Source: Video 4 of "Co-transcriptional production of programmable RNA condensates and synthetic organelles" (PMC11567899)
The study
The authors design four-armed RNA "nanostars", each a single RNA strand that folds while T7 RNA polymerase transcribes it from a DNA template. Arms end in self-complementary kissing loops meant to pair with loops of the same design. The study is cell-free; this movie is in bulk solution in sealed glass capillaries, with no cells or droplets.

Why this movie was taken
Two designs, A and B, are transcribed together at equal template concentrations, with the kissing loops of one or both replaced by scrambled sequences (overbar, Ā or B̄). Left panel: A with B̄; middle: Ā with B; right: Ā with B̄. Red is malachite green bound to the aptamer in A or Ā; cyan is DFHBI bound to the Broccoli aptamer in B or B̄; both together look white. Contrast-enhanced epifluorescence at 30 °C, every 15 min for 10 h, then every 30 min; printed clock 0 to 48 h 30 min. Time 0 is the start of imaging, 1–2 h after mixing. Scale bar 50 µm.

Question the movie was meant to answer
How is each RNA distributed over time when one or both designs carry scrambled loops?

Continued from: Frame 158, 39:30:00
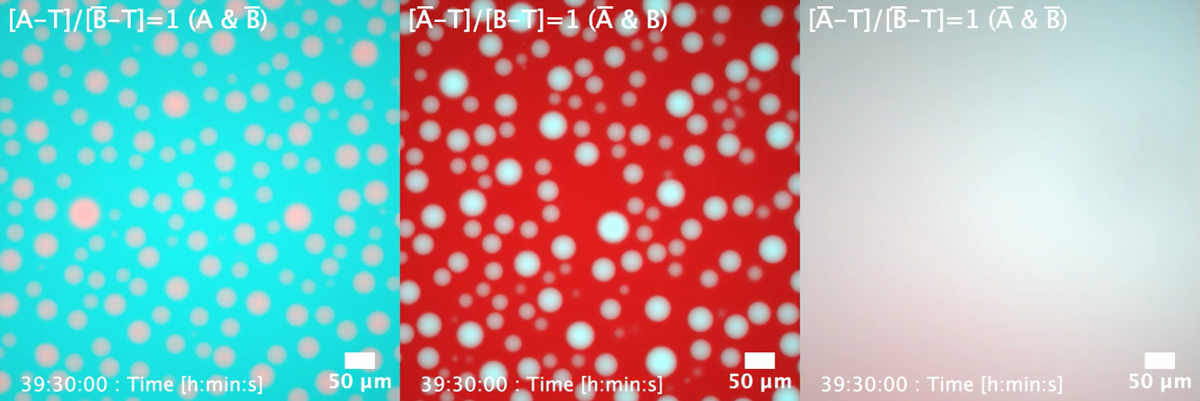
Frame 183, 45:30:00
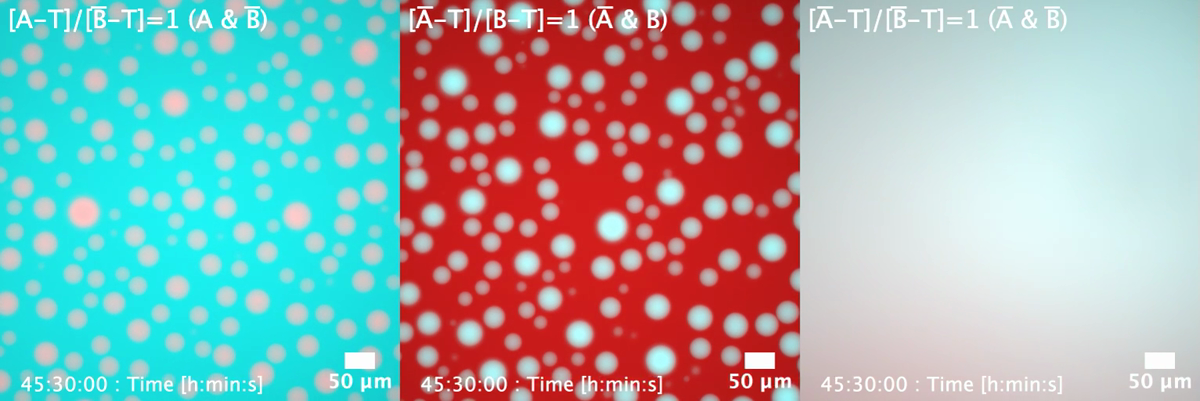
Most condensates now sit too far apart to meet, yet three B pairs fuse, so the network still flows at the end of the second day. Two bodies about 30 µm across touch at 41:00, are oval by 42:30 and nearly round by 44:00. A second pair about 26 µm across touches at 42:00, is a peanut at 42:30 and nearly round by 45:00. A third, with a body near 40 µm taking in one near 25 µm, touches around 41:30 and is nearly round by 45:00. The smaller pairs take about 3 h against the 3.5–4 h of larger ones, as a viscous liquid predicts because relaxation time scales with size, so kissing loops probably still exchange freely.

Other B bodies sit almost side by side for all 6 h without joining, so any attraction between them must be very short-ranged and stars do not visibly pass from small to large bodies. A bodies keep their size and place and still exclude B̄. The Ā glow fades slightly more and the doubly scrambled mixture shifts further toward Broccoli while staying smooth, fitting continued malachite green signal loss.

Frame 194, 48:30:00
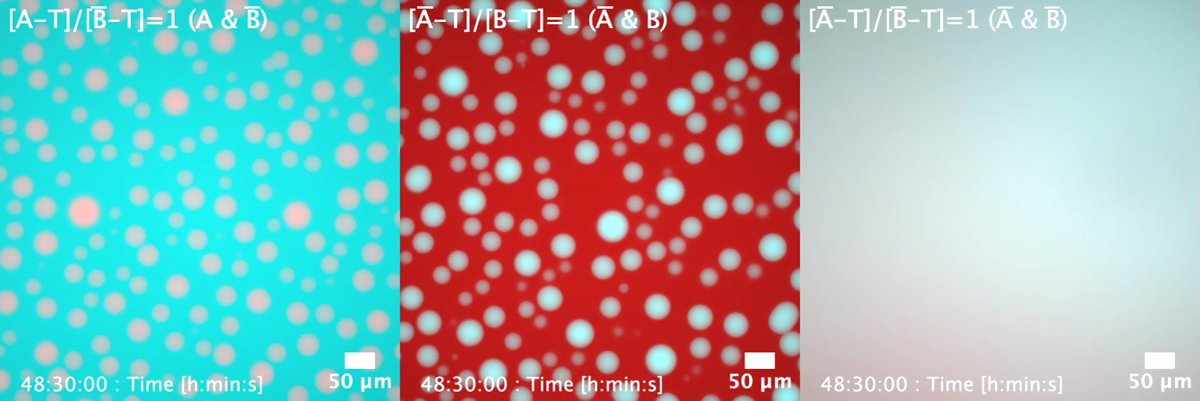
Condensates of both designs are still fusing as the recording ends, so their kissing loops probably keep exchanging partners after two days. One unequal B pair, about 25 and 35 µm across, touches by 46:00, is a peanut at 46:30, an oval by 47:30 and nearly round by 48:30. A second B pair meets around 46:30 and is still oval at the end, while a small body has reached a larger one by about 47:30 and is mostly absorbed an hour later. In the A mixture, a body about 20 µm across creeps up to one near 27 µm and the two are bridged in the last frame. A had shown no clear fusion for many hours, so this shows that its networks can still join and that encounters, not hardening, were scarce.

Most isolated bodies still hold their size. A and B each gather into their own condensates, whereas their scrambled partners stay mainly in the surrounding solution. The partner signal inside is about 10% lower than outside for A and 7% for B, more in the largest bodies. The doubly scrambled mixture flickers slightly and never forms visible bodies. Intact loops therefore decide which RNA condenses, and scrambled stars are at least partly excluded, though contrast-enhanced epifluorescence cannot give the exact partitioning.

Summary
T7 RNA polymerase keeps producing RNA nanostars, and those with intact kissing loops cross-link into dense, liquid networks while scrambled ones stay mainly dissolved. At 0 h little aptamer signal has accumulated. B condensates appear by about 15 min and A by about 30 min, at first irregular, then growing from new transcripts, landing condensates and fusion. Dissolved B̄ and Ā brighten around them, and the doubly scrambled mixture brightens without forming bodies. The combined size of the condensates stops growing at about 4–6 h. Broccoli light levels off at about the same time, while malachite green keeps rising to about 20 h and then fades. From then on fusion dominates. B pairs about 35 µm across take roughly 3.5 h to round at 9, 16–20 and 21–25 h, and A pairs relax at the same pace for their size, so loop bonds probably keep breaking and re-forming. Isolated bodies barely change size. Encounters become rare as neighbours are used up, yet B pairs still merge at 46–48.5 h, and one A pair bridges in the last frame.

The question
Each RNA condenses only when its own loops are intact. A forms malachite green-bearing bodies in B̄ solution and B forms Broccoli-bright bodies in Ā solution, as at 03:00, 08:00 and 48:30; Ā with B̄ stays smooth in those same frames despite strong signal in both channels. The movie answers clearly which RNA condenses and where it gathers. It answers only partly how fully the scrambled partner is excluded. Late in the movie Broccoli signal is about 10% lower inside A than beside it and malachite green about 7% lower inside B, and both deficits deepen with body size, as exclusion by taller bodies predicts. Light from solution above and below and contrast enhancement prevent partition coefficients. Clusters too small to see remain possible in the doubly scrambled mixture.

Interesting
1. B condensed before A. In the paper's movie of single designs, A and B both show specks from the start, whereas B leads when both are transcribed together. Malachite green also lags Broccoli in the doubly scrambled mixture, where no loops pair. Slower A output in competition, or slower dye response, is therefore likelier than weaker A loops. Confidence is moderate; measuring RNA yield in each mixture would test it.

2. A and B fusions relax at the same rate for their size, about 1.4 min per µm of final diameter, from 9 to 48 h, so no ageing shows and A's late quiet reflects few encounters. One A pair sat almost touching for about 10 h before bridging, then rounded normally. Confidence is fairly high for flow, with glass drag uncertain. Another kissing-loop RNA, three-armed and annealed, gave a relaxation time of 172 min for one fusing condensate, and its photobleached spots did not recover within 5 min (PMC11289419), so photobleaching recovery here would need long recordings of young and old condensates.

3. Malachite green rose for some 15 h after condensates stopped growing. Slow dye binding or aptamer folding could explain it without new RNA, while the Broccoli plateau could reflect scarce DFHBI. The mismatch is clear, the cause a guess. Adding fresh dye at 6 and 20 h, and measuring total RNA, would separate these.

4. Small isolated bodies persisted beside large ones for tens of hours. Ostwald ripening may be very slow because few sticky stars remain dissolved or leave the network. The persistence is clear, the mechanism a guess. Measuring the dilute phase and tracking volumes confocally after stopping transcription would test it.

